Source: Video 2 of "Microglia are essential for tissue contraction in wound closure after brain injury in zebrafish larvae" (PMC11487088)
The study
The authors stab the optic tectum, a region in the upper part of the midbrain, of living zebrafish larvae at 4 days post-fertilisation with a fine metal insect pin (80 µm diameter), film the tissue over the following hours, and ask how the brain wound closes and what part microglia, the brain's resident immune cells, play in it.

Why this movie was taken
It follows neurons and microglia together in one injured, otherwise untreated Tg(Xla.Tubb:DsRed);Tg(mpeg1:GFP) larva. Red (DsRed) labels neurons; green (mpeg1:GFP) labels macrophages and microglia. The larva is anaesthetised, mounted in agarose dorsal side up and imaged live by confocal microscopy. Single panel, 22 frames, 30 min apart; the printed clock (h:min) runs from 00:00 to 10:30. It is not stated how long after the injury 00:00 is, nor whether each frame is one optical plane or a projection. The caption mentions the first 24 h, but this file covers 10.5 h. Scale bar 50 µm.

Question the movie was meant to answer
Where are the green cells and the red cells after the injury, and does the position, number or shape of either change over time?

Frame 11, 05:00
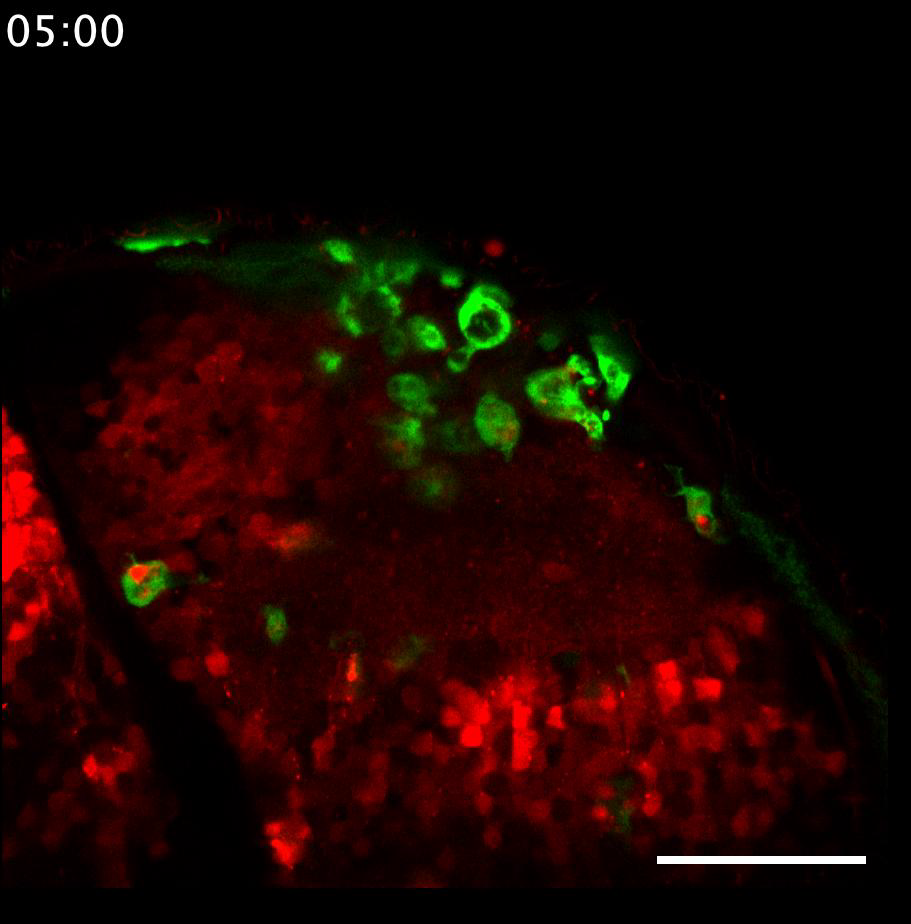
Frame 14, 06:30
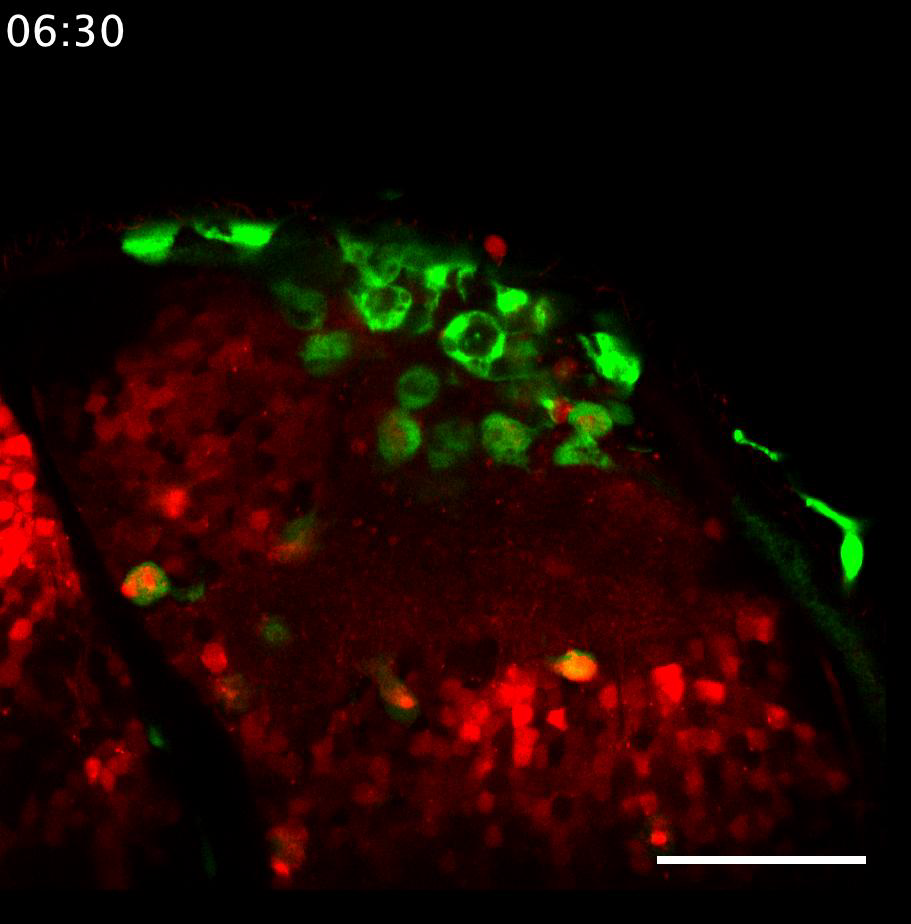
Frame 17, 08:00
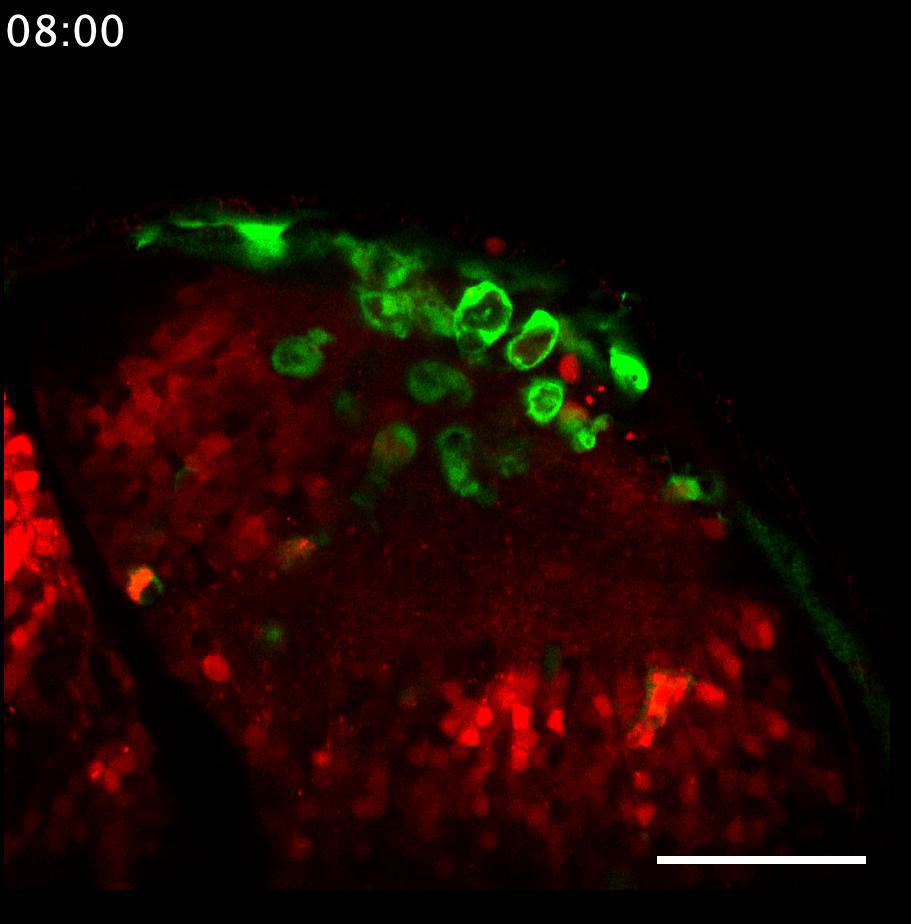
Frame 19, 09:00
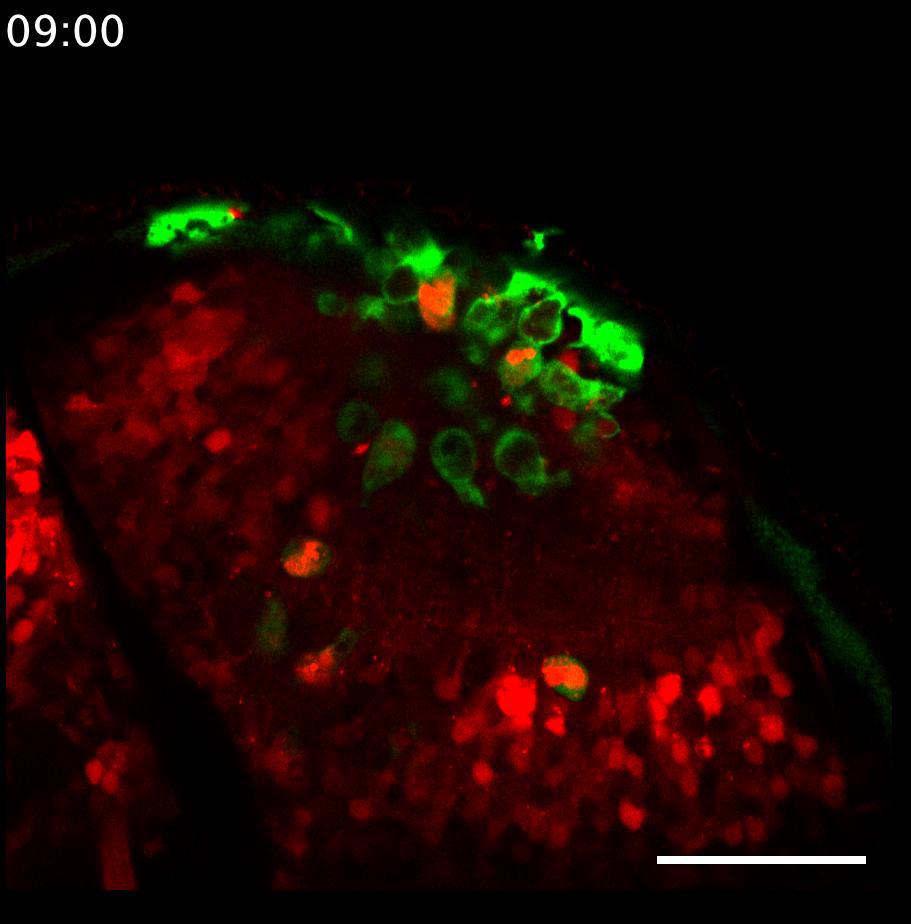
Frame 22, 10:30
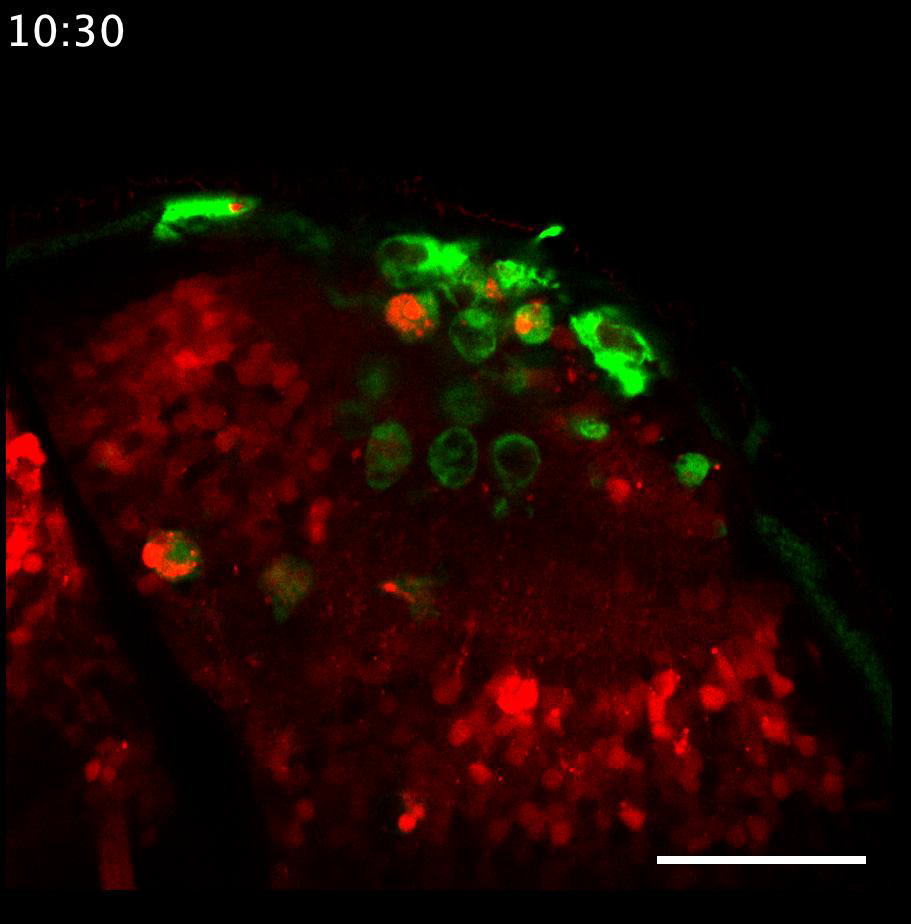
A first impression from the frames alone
Most large phagocyte cavities carry no DsRed although the cells sit among labelled neurons. Large dark cavities about 8 to 9 µm wide recur in outer mpeg1 cells, but only a few, such as the lateral neighbour at 08:00, contain DsRed. Deep phagocytes, by contrast, are packed with it. DsRed is known to be fairly stable in acid and to resist proteolysis, so neuronal cytoplasm might be expected to stay visible for hours. The empty cavities may therefore hold fluid, lipid-rich membrane, blood or skin cells, or glia. They would then show a cargo other than neuronal cell bodies, perhaps drainage of wound oedema by macropinocytosis. The contrast between the two sites is seen; the cargo is a guess, and older cargo could simply be degraded or come from axons with little DsRed.

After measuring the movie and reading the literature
Some wound microglia vacuoles lack neuronal red
In one stabbed fish brain, four of seven tracked immune cells with a large internal compartment at the wound showed no extra neuronal red label in it, while immune cells deeper in the brain were often full of it; what the compartments hold could not be tested.

What these cavities contain cannot be tested with this movie: it has no volumes, fluid tracer, lysosome dye or non-neuronal reporter, and no cavity could be followed from filled to empty.

What is seen comes from one larva. Microglia gathering at the wound develop one large hole, 5.6-8.0 µm across, between clock 04:30 and 10:30. The 22 measurable cavity-frames link into seven tracks. Four of seven show no red above nearby tissue, one is ambiguous (+15, beside black background), and two hold faint DsRed at about neuropil level. None is bright. "Most" is therefore only four, perhaps five, of seven. The frame-level comparison with surroundings was also not significant (p = 0.057).

The measurement finds cargo when it is there: packed wound cells reach 185-218. Deep phagocytes are redder: 79 of 101 green object-frames are more than a tenth bright red, against 4 of 160 near the wound, although neurons overlapping deep cells and merged wound cells exaggerate this. There are exceptions both ways. Green signal hides red only where it is saturated, but compression could lose faint cargo.

The reader's inference of fluid or another cargo depends on DsRed surviving for hours. Evidence is divided. One packed wound cell stays near 200 for two hours, and the faint cavities did not darken while followed; both oppose rapid loss. One deep packed cell lost nearly all bright red by four hours, which may be digestion or leaving focus. Deep cells were already red at the first frame, about 2 hpi, so feeding history alone could give the site contrast.

The largest cavity holds a green internal structure; the deeper one profiled does not. My leading reading, about 0.5 and inferred, is a late phagocytic compartment such as the gastrosome, which enlarges with neuronal death (PMC13250125). Fluid and unlabelled cells, about 0.2 each, remain open.

Vacuoles also appear in two of five other movies, V4 and V5, but none labels neurons. Fig 3G seems to show this sequence with its hollow cells, and the passages read do not mention them. Figs 1, 2, 4 and S3 add nothing on cargo. What is left as new is small: a stab-wound setting with four of seven large cavities lacking detectable neuronal label. Herzog 2019, on the same injury, could not be found and may already cover it.

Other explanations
(1) Fluid (macropinocytosis or oedema): about 0.2. For: 4 of 7 tracks show no red excess and the deeper cell's lumen is empty. Against: 2 of 7 hold faint red, one has internal structure, and the largest lasts about 3 h (frames 10-16), long for a macropinosome (general knowledge). Untested: no tracer. (2) Unlabelled or non-neuronal cells engulfed or wrapped: about 0.2. For: cell-sized lumens; round bodies outlined by astroglial membrane beside microglia in V5 and V7. Untested: no reporter here. (3) Nucleus or display effect: about 0.1. Against: free GFP normally enters nuclei (general knowledge), many neighbours have no hole, suppression only at saturation. Hoechst in Fig 3D is too coarse to decide. (4) Different feeding histories explain the SITE contrast without special cargo: deep cells are already 75% bright red at frame 1, about 2 hpi. Compatible with all the above; untested.

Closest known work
Nearest opened: PMC13250125 (Villani 2026; passages): engulfed neuronal material gathers in one electron-lucent, lipid-rich gastrosome that enlarges with neuronal death; it also cites this for zebrafish microglia. Same: large single compartment in zebrafish brain. Differs: transplanted human cells, no stab wound, neuron-derived material shown inside enlarged gastrosomes. Left as new: only that, at a tectal stab wound, 4 of 7 such large cavities show no DsRed excess beside a red-packed deep population. PMC4553390 (Morsch 2015; passages): clearance of ablated spinal neurons, average 251 min; engulfed fluorescence disappears, read as conceivable degradation; different site and an AnnexinV marker. PMC9674339 (opened, keywords gave no match; abstract: one corpse at a time). Not opened: PMC9630563 (macropinosomes, listing). Herzog 2019 (same injury, debris clearance) was searched for and not found, so it may already show this.

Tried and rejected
Automatic hole filling missed open cavities and took gaps between cells, so seeded outlines were used; several failed and fell below the 5 µm cut, so the 7 tracks are a hand-seeded sample, not a census. Red under saturated green as the whole cause: rejected for lumens. Drift and repeated frames: rejected. V4 is a projection without neuronal label. The red 36 split was chosen after seeing values; the per-track difference from surroundings avoids that cut and weakens the claim from 17 of 22 frames to 4 of 7 tracks. Withdrawn: my earlier wording that all dim cavities were no redder than adjacent tissue (one track is +14.9).

